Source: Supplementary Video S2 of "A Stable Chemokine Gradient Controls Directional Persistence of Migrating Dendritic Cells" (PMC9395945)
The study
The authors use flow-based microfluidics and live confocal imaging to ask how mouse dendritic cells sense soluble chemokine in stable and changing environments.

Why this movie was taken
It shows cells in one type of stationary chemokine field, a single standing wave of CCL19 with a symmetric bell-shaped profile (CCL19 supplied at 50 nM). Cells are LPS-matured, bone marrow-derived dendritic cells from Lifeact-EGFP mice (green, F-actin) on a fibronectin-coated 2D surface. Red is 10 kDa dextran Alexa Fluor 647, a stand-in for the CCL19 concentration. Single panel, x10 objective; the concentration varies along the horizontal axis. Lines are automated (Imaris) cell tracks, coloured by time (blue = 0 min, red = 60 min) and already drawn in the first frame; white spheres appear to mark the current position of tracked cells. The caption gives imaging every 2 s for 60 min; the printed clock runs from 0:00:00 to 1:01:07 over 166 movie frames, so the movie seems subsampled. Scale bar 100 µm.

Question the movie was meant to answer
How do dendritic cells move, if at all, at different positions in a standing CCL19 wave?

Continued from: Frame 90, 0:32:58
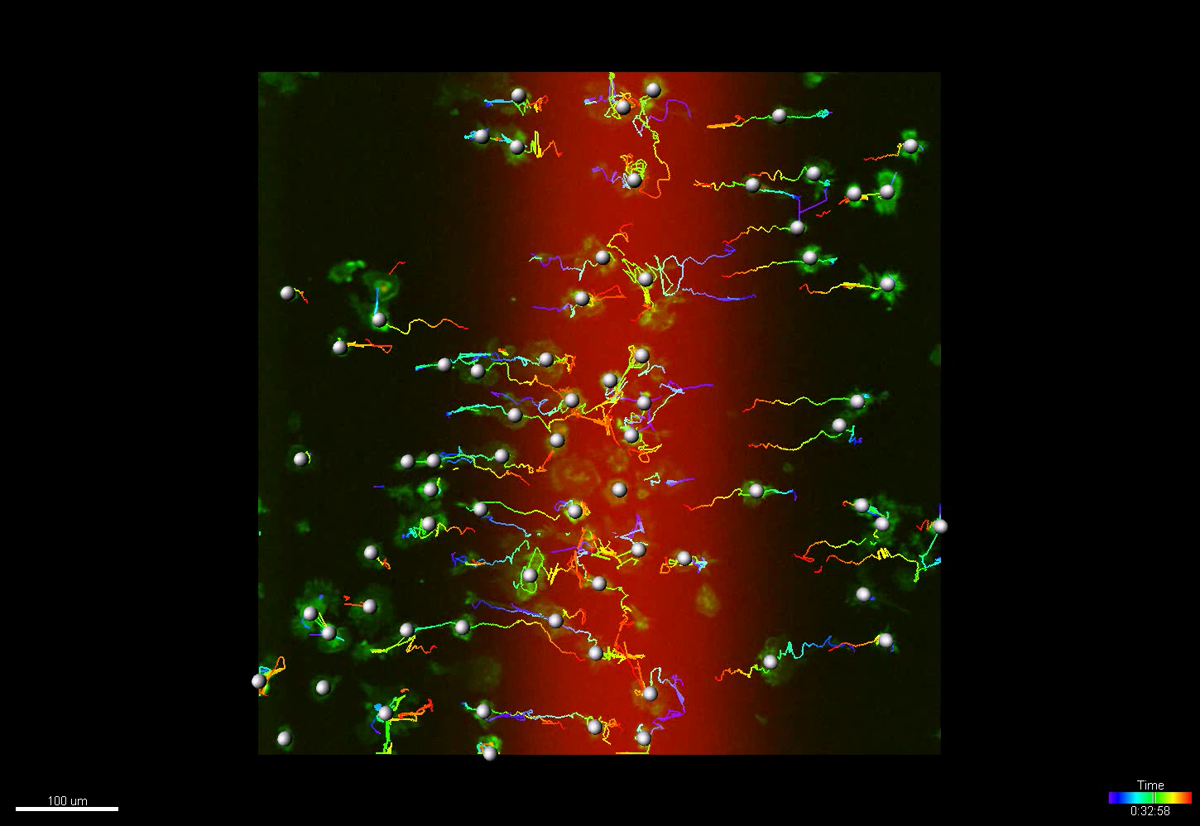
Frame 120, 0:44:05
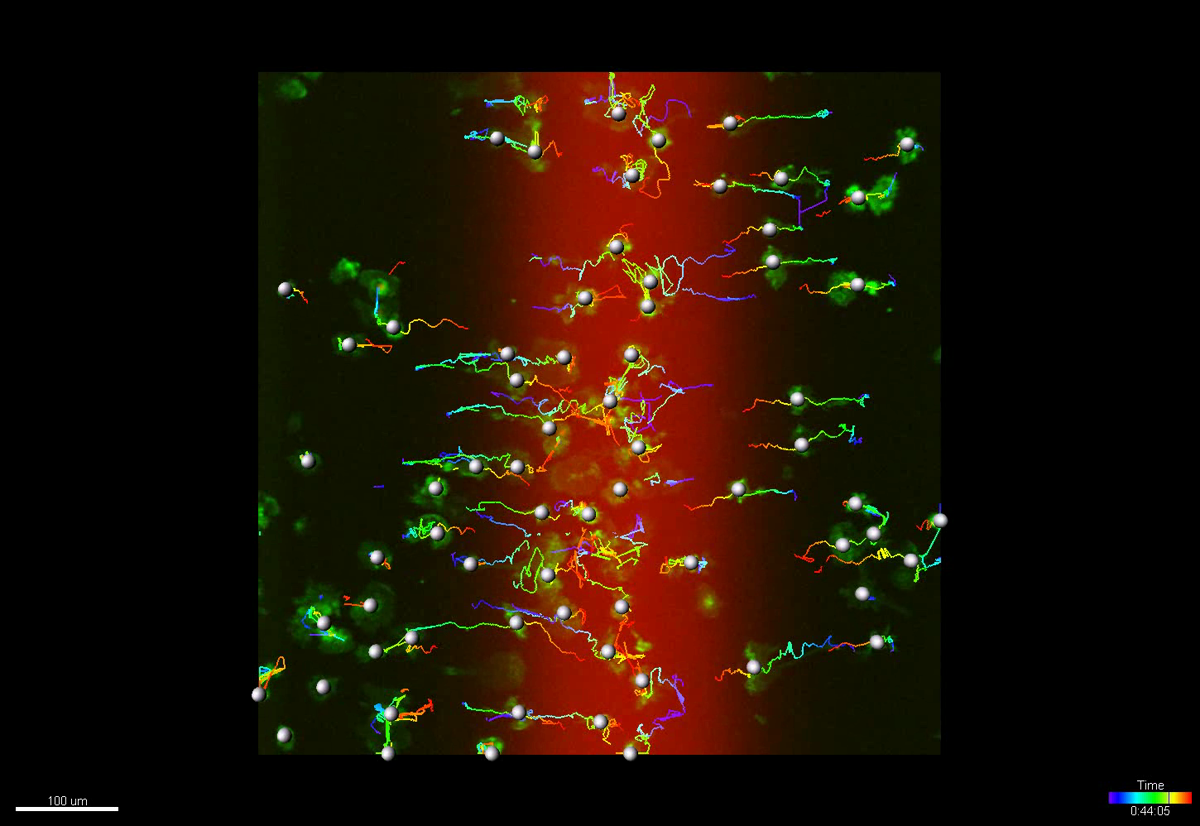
Dendritic cells on both flanks are still climbing after 44 minutes, so the steady CCL19 slope keeps steering them. Most clear climbers gain about 30-60 µm in 11 minutes, or 3-5 µm/min, at least as fast as before. Opposite headings on the two flanks argue against fluid drag. Dextran remains steady, though it would not reveal local CCL19 uptake by the cells.

Recruitment has also deepened, and one late starter shows what it involves. This cell had lingered low on its slope as a compact, spiky body; its Lifeact then spreads into a broad sheet on the crest-facing side, and a dense rear is drawn after it for about 30 µm. Probably a weak CCR7 signal has finally fixed one side as the front. Two outer-flank cells facing each other across the wave cover about 50-60 µm. Pausing persists: one flank cell holds still for the last three minutes while neighbours advance, suggesting that polarity is renewed cell by cell.

In the crest, one cell travels roughly 50 µm mostly along the ridge, while others barely move. Motility without inward bias fits a flat profile, but zigzags among overlapping crest cells are probably track swaps. Several of the farthest cells remain in place.

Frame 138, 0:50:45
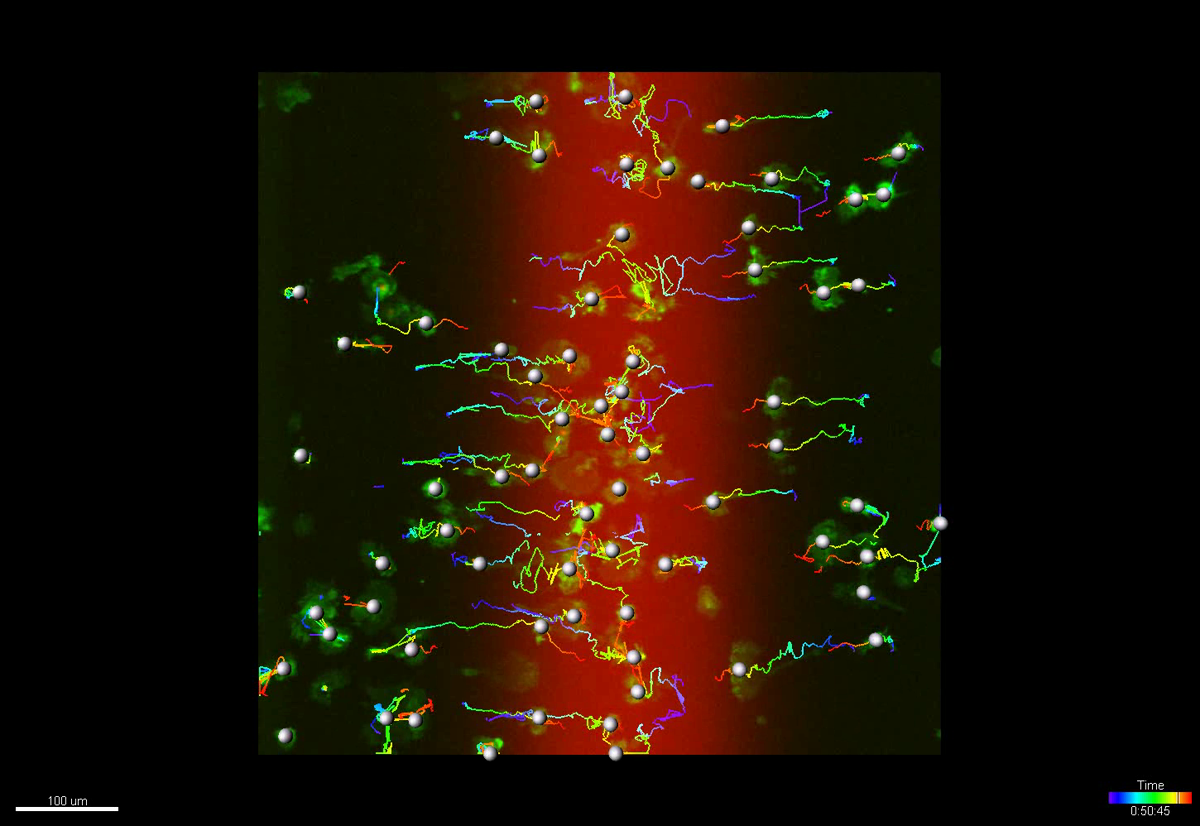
Late recruitment now reaches beyond the flanks on both sides of the wave. At the foot of one slope an outer-zone dendritic cell crawls about 30 µm inward in 6.7 minutes, and across the wave another from still farther out covers about 43 µm, or 6 µm/min, its compact Lifeact body moving with the track rather than in one jump. Both have probably stabilized a protrusion facing the CCL19 source after a long wait, so the responsive range is not a sharp boundary. Several neighbours stay put, so either sensitivity or the chance of polarizing differs between cells.

Established climbers on both flanks advance about 15-27 µm, or 2-4 µm/min, without a general slowdown from desensitization. One late starter pushes its broad Lifeact front about 20 µm onward while a second marker sits on its rear. The dextran wave wobbles sideways by about 10 µm near 0:44:49 and settles within about two minutes, too briefly to divert these cells. One cell on the crest's shoulder still gains about 24 µm inward, so some usable slope probably persists there, while other crest-edge cells pause.

Inside the crest, one cell travels roughly 28 µm mainly along the ridge. Two nearby markers vanish although Lifeact signal remains, indicating lost tracks rather than departed cells.

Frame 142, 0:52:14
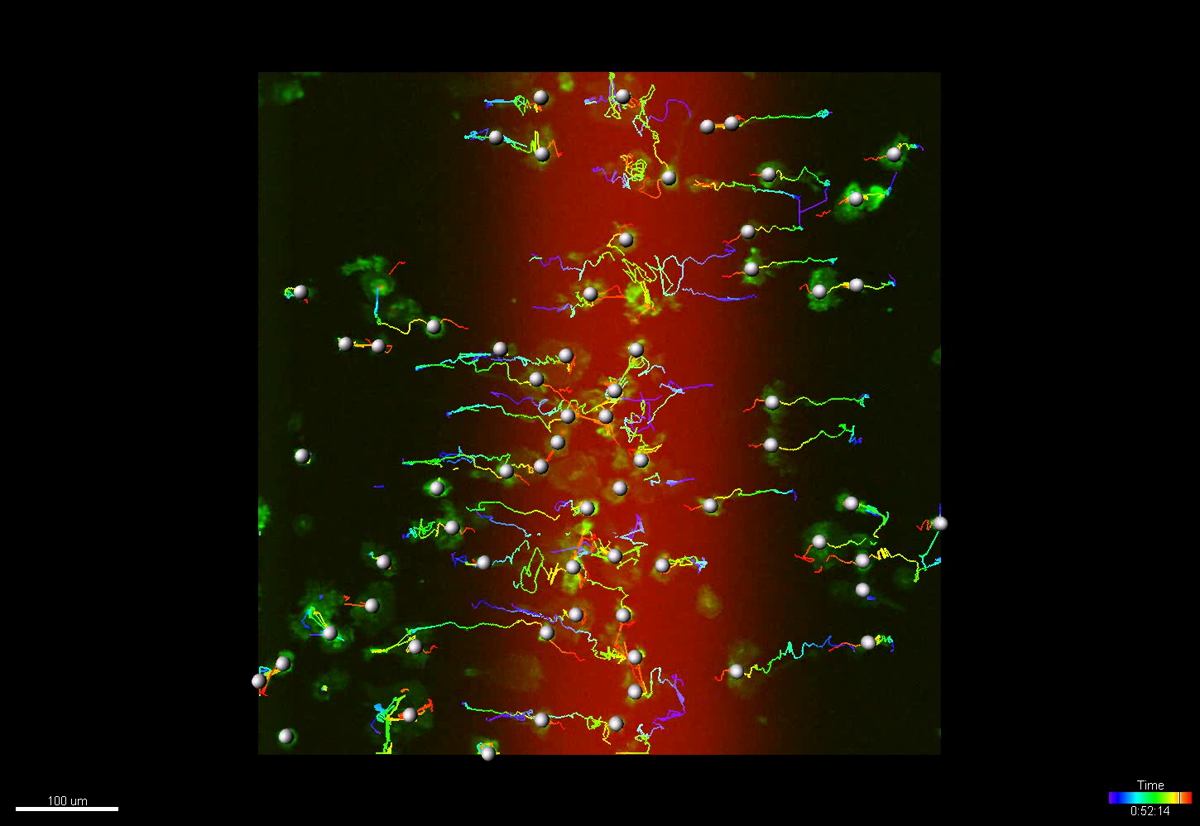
The CCL19 field is briefly disturbed, and the dendritic cells keep their headings through it. From 0:51:07 dextran spreads outward, roughly doubling at the foot of both slopes while the crest dims by about a tenth; by 0:51:51 the wave has narrowed instead, and by 0:52:14 it is nearly back to its usual shape. A short fluctuation in the flow that shapes the wave would probably do this. Flank cells continue inward at a median of about 2 µm/min, little different from before, so polarity already established seems to ride out a disturbance lasting under a minute.

Two late starters, one low on each flank, each crawl about 8 µm inward in small successive steps over 89 seconds, or 5-6 µm/min. Because they began climbing before the disturbance, the extra dextran at the foot did not launch them. Elsewhere on the flanks, several cells gain only about 3-6 µm and others barely shift, consistent with intermittent turnover of protrusions and fibronectin contacts. The farthest tracked cells stay put.

In the crest, one cell moves about 12 µm mostly along the ridge, as expected with little slope to read. A neighbouring marker disappears and returns about 18 µm away, so that is probably reassignment. Markers also split, merge or vanish where Lifeact signal persists, notably in a bright outer pair, so marker counts here do not show cells arriving or leaving.

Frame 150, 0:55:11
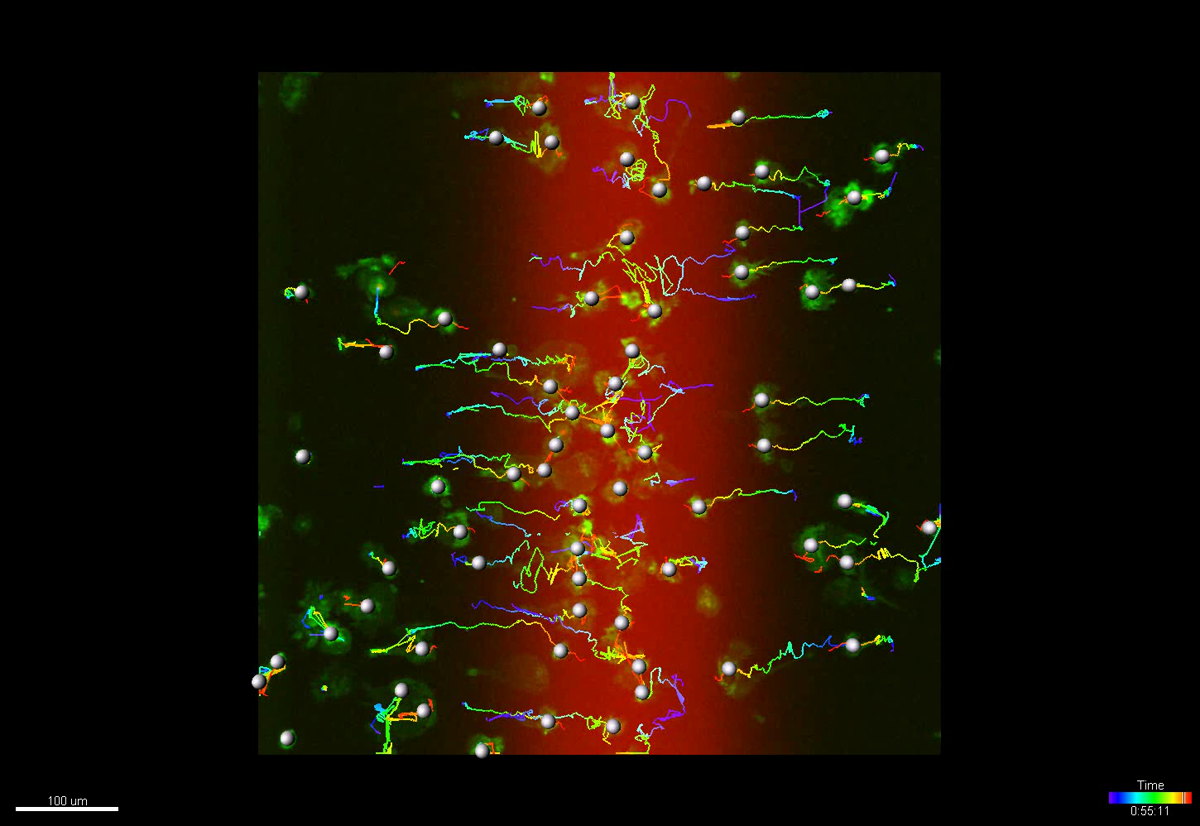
Dendritic cells low on the flanks are now among the quickest climbers. Two late starters on one lower slope each crawl about 15 µm inward in three minutes, and one on the opposite slope gains about 14 µm, all near 5 µm/min. Most cells higher on the flanks advance about 6-12 µm. So a weak signal may delay polarization without making the subsequent crawling slow. A low, unsaturated CCL19 level could still give a large relative difference in CCR7 occupancy across the cell, though individual variation would also fit.

Recruitment remains incomplete: several of the farthest cells stay put, while one low-flank cell edges about 5 µm outward. An apparent 12 µm entry at the field's edge is weaker evidence, since part of that cell may lie out of view.

The dextran profile is steady. One crest cell crosses obliquely by about 16 µm and another drifts slightly outward, while some hardly move, again fitting a weak slope. New and vanished markers among overlapping cells mostly reflect tracking.

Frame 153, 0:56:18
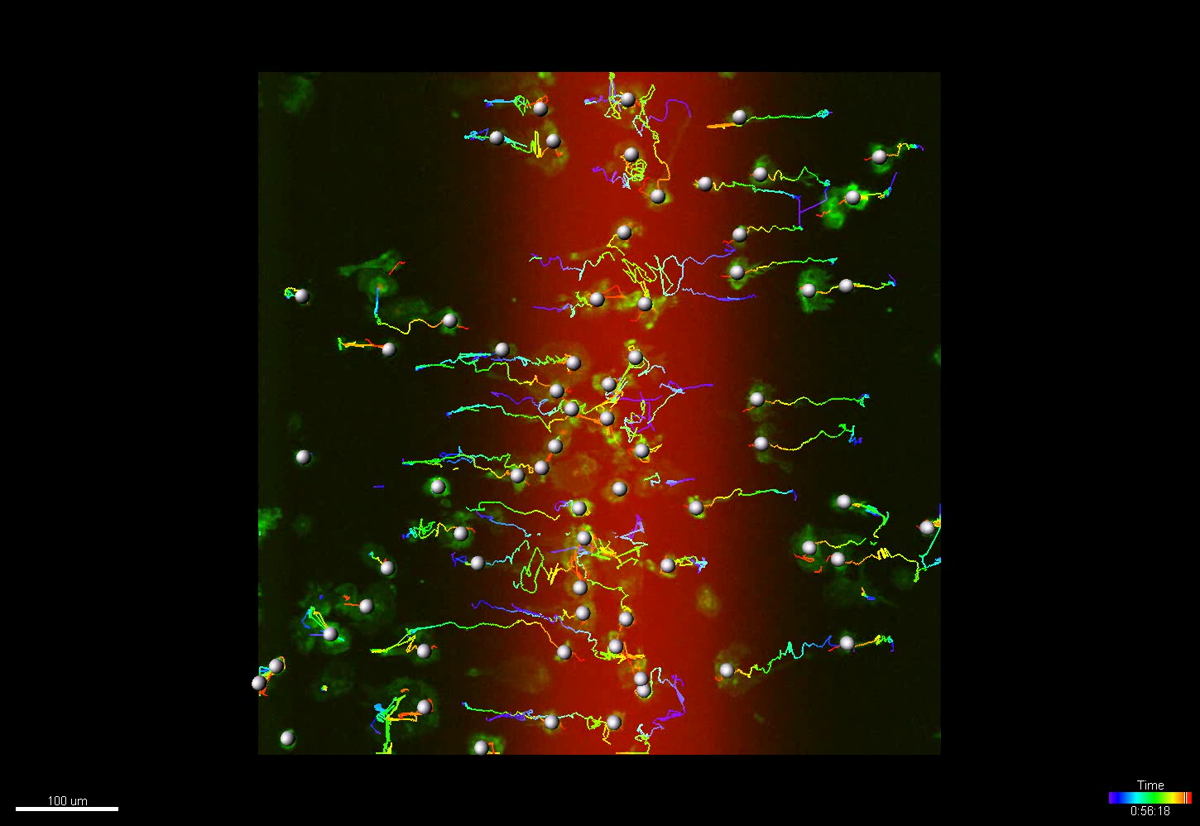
Late-recruited dendritic cells keep their inward polarity low on both flanks, so their quicker climbing was not just a brief burst. Over 67 seconds, one crawls about 9 µm up-gradient in steady steps and another on the same slope gains roughly 6 µm, while a cell on the facing slope advances about 5 µm. Many established climbers gain only 2-5 µm or pause. The dextran profile is steady, so the difference probably reflects each cell's protrusion-adhesion cycle, perhaps with a stronger relative CCR7 signal low on the slope. The farthest cells still wait.

In the crest, several markers shift 7-12 µm, mostly along the ridge and in opposing directions, as expected where little slope orients the actin front. One crest marker moves about 12 µm as Lifeact-rich protrusion extends the other way, so it may record shape change or overlap with a neighbour rather than crawling. Two markers appear among existing crest cells and an outer one vanishes, which again is probably tracking.

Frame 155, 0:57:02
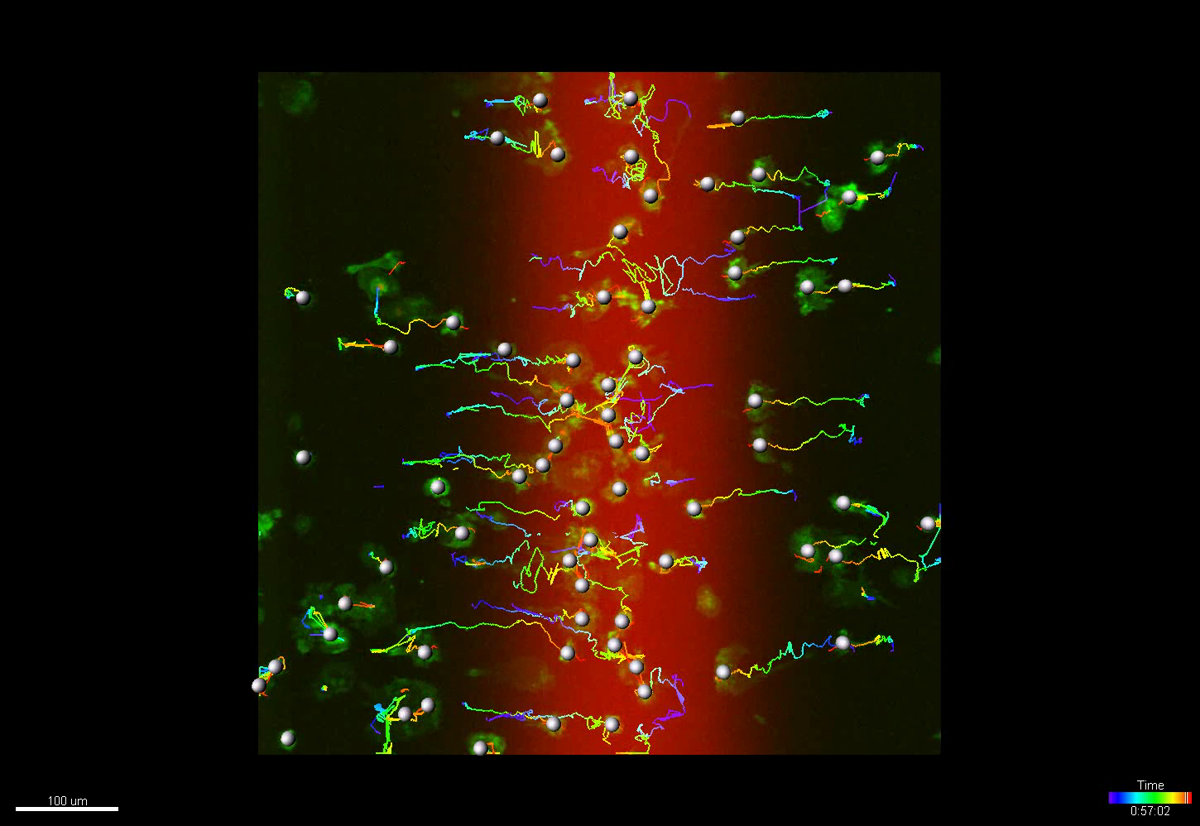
Flank dendritic cells keep edging inward, and 44 seconds adds consistency rather than distance. Most gain only 1-4 µm, but the small steps point up-gradient from both sides, including late starters low on each slope, which fits continued CCR7-biased protrusion on a steady dextran profile. A few pause, and the farthest cells still wait.

Motility without a shared direction persists in the crest: two upper cells move 5-7 µm one way across it while another moves about 7 µm the opposite way. At the crest edge, one cell's centre shifts about 14 µm, mostly along the ridge and mainly in the first 22 seconds. That is fast for crawling and beside a neighbour shifting the other way, so it may include adhesion release, shape change or a tracking error.

An outer cell's apparent 20 µm outward jump within a spread cluster is more likely reassignment than repulsion. Likewise, two crest markers merge and others split where Lifeact signal remains, so tracking explains these better than cell fusion or division.

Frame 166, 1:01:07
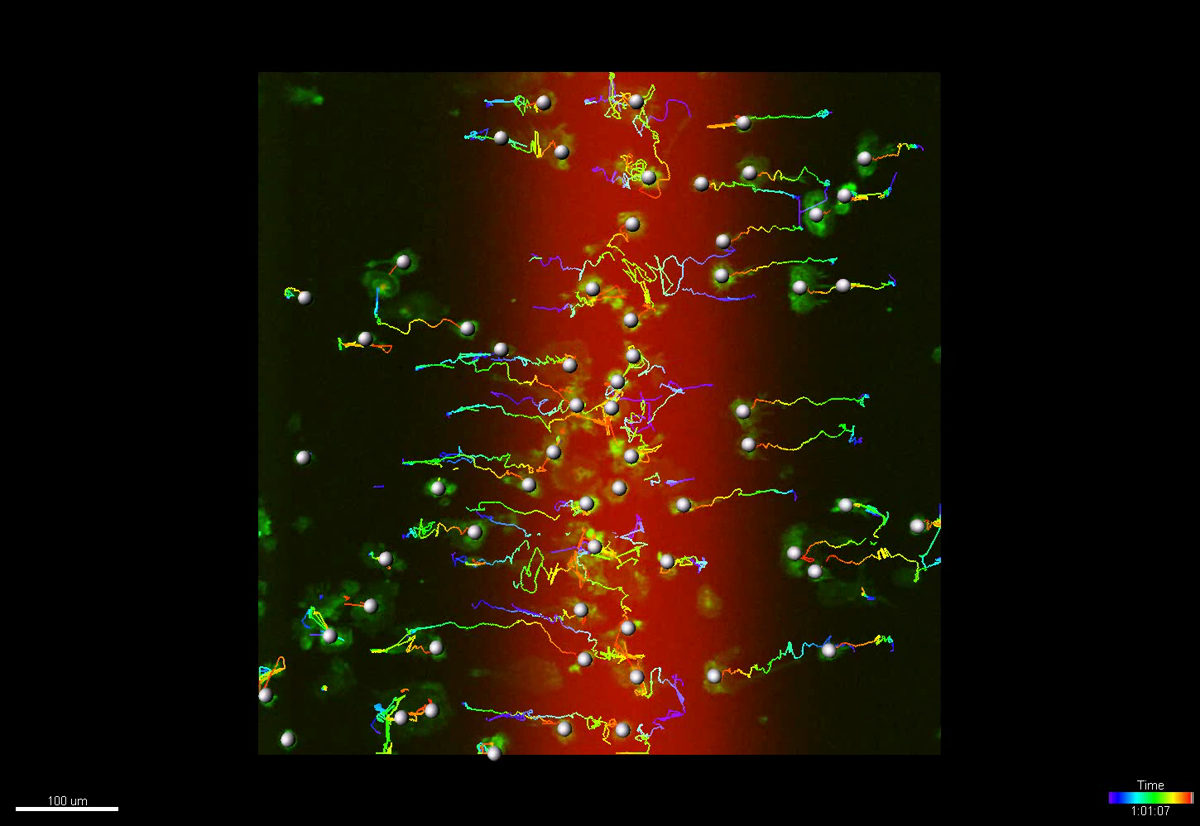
Dendritic cells on both flanks are still climbing as the hour ends, so the CCL19 slope has remained a readable cue throughout. Many gain about 10-15 µm inward in four minutes, or 2.5-4 µm/min, including low-flank late starters. Lasting chemotaxis suggests that CCR7 desensitization is incomplete or offset by recycling, though this movie does not show the receptor.

Late recruitment continues. On one side two outer-zone cells gain about 10-13 µm, and a cell with a broad Lifeact front pulls away from a bright pair, advancing about 12 µm in the last three minutes. One low-flank marker shifts about 25 µm outward, but mostly in two sudden steps while a Lifeact patch stays behind it on the crest side, so it more likely follows signal shifting within a stretched cell than down-gradient crawling. A 25 µm inward shift in an outer-zone cluster is a marker returning to a spread cell that has not moved. Three of the farthest cells have not moved.

Crest cells shift roughly 10-20 µm in mixed directions or pause, fitting motility without steering on a nearly flat slope. Several markers vanish there among persisting Lifeact signal, so lost tracks are likelier than departures. Overall, direction follows the local slope where CCL19 is detectable, rather than high concentration alone.

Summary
CCL19 probably acts through CCR7 and Gαi to bias actin protrusion toward the side of the dendritic cell with more occupied receptors, while fibronectin adhesions supply traction. Dextran shows a nearly constant wave for the hour, apart from early dimming at one faint foot and brief disturbances, the largest at 0:51:07-0:51:51. The spread of movement is therefore mainly a property of the cells. By 0:02:58, cells at both crest edges were converging. By 0:13:42, inner-flank cells were climbing persistently, mostly at 2-3 µm/min, with pauses. Recruitment then spread outward: several outer-flank cells that had moved less than about 5 µm by 0:32:58 climbed roughly 55-110 µm by 1:01:07, often at 3-5 µm/min. At least one late starter changed from a spiky body to a broad crest-facing Lifeact front. Tracked positions more than 200 µm from the crest fell from about 31 to 15. Climbing continued to the end, so any CCR7 desensitization did not abolish steering, though receptors were not imaged. Inner-flank cells that entered the crest changed from fairly straight inward paths to tangled ones, and crest cells paused or wandered. Some of the farthest cells stayed put despite spread, Lifeact-rich bodies.

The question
Dendritic cells on both flanks migrate up-gradient toward the crest, inner ones first and many outer ones after a delay. In the crest they are motile but share no direction, and beyond the responsive flank several remain in place. The movie answers this clearly as a description: compare 0:02:58 (early convergence), 0:32:58 (waiting outer cells), 0:55:11 and 1:01:07 (late climbers, tangled crest). Direction follows local slope rather than high concentration alone. Other movies of the study agree: tracked cells stall after the gradient is removed and turn back when it is moved to their other side. The mechanism is only partly answered: there is no uniform-CCL19 or CCR7-deficient control here, high receptor occupancy could also blunt crest steering, and track swaps obscure individual crest cells.

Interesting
1. Outer cells wait, then leave at the speed of earlier climbers. In the kymograph, two outer neighbours hold position until about 41-43 and 51 min; in the first, a broad front was already spreading toward the crest from about 36 min, before the rear let go. A weak signal may set the chance of polarizing rather than crawling speed. The delay is clear; its cause is not. Measure waiting times across CCL19 doses with Gαi inhibition.

2. Many responders start about 200 µm or more from the crest, where displayed dextran is only a few percent of the crest. CCR7 may read small relative differences, or CCL19 may spread or bind differently from dextran, as it does in collagen gels (PMC9234131). I am moderately sure, since display scaling hides low signal. Quantify raw dextran and labelled CCL19, and test CCR7-deficient cells.

3. Crest cells wander without obviously crossing to the opposite flank; one marked cell hardly moves all hour. Slopes on either side may return strays, trapping cells without stopping them, while saturation or crowding could also restrain them. I am fairly sure of retention, less of its cause. Flatten the field to uniform 50 nM CCL19 and watch whether they disperse, using sparse labelling.

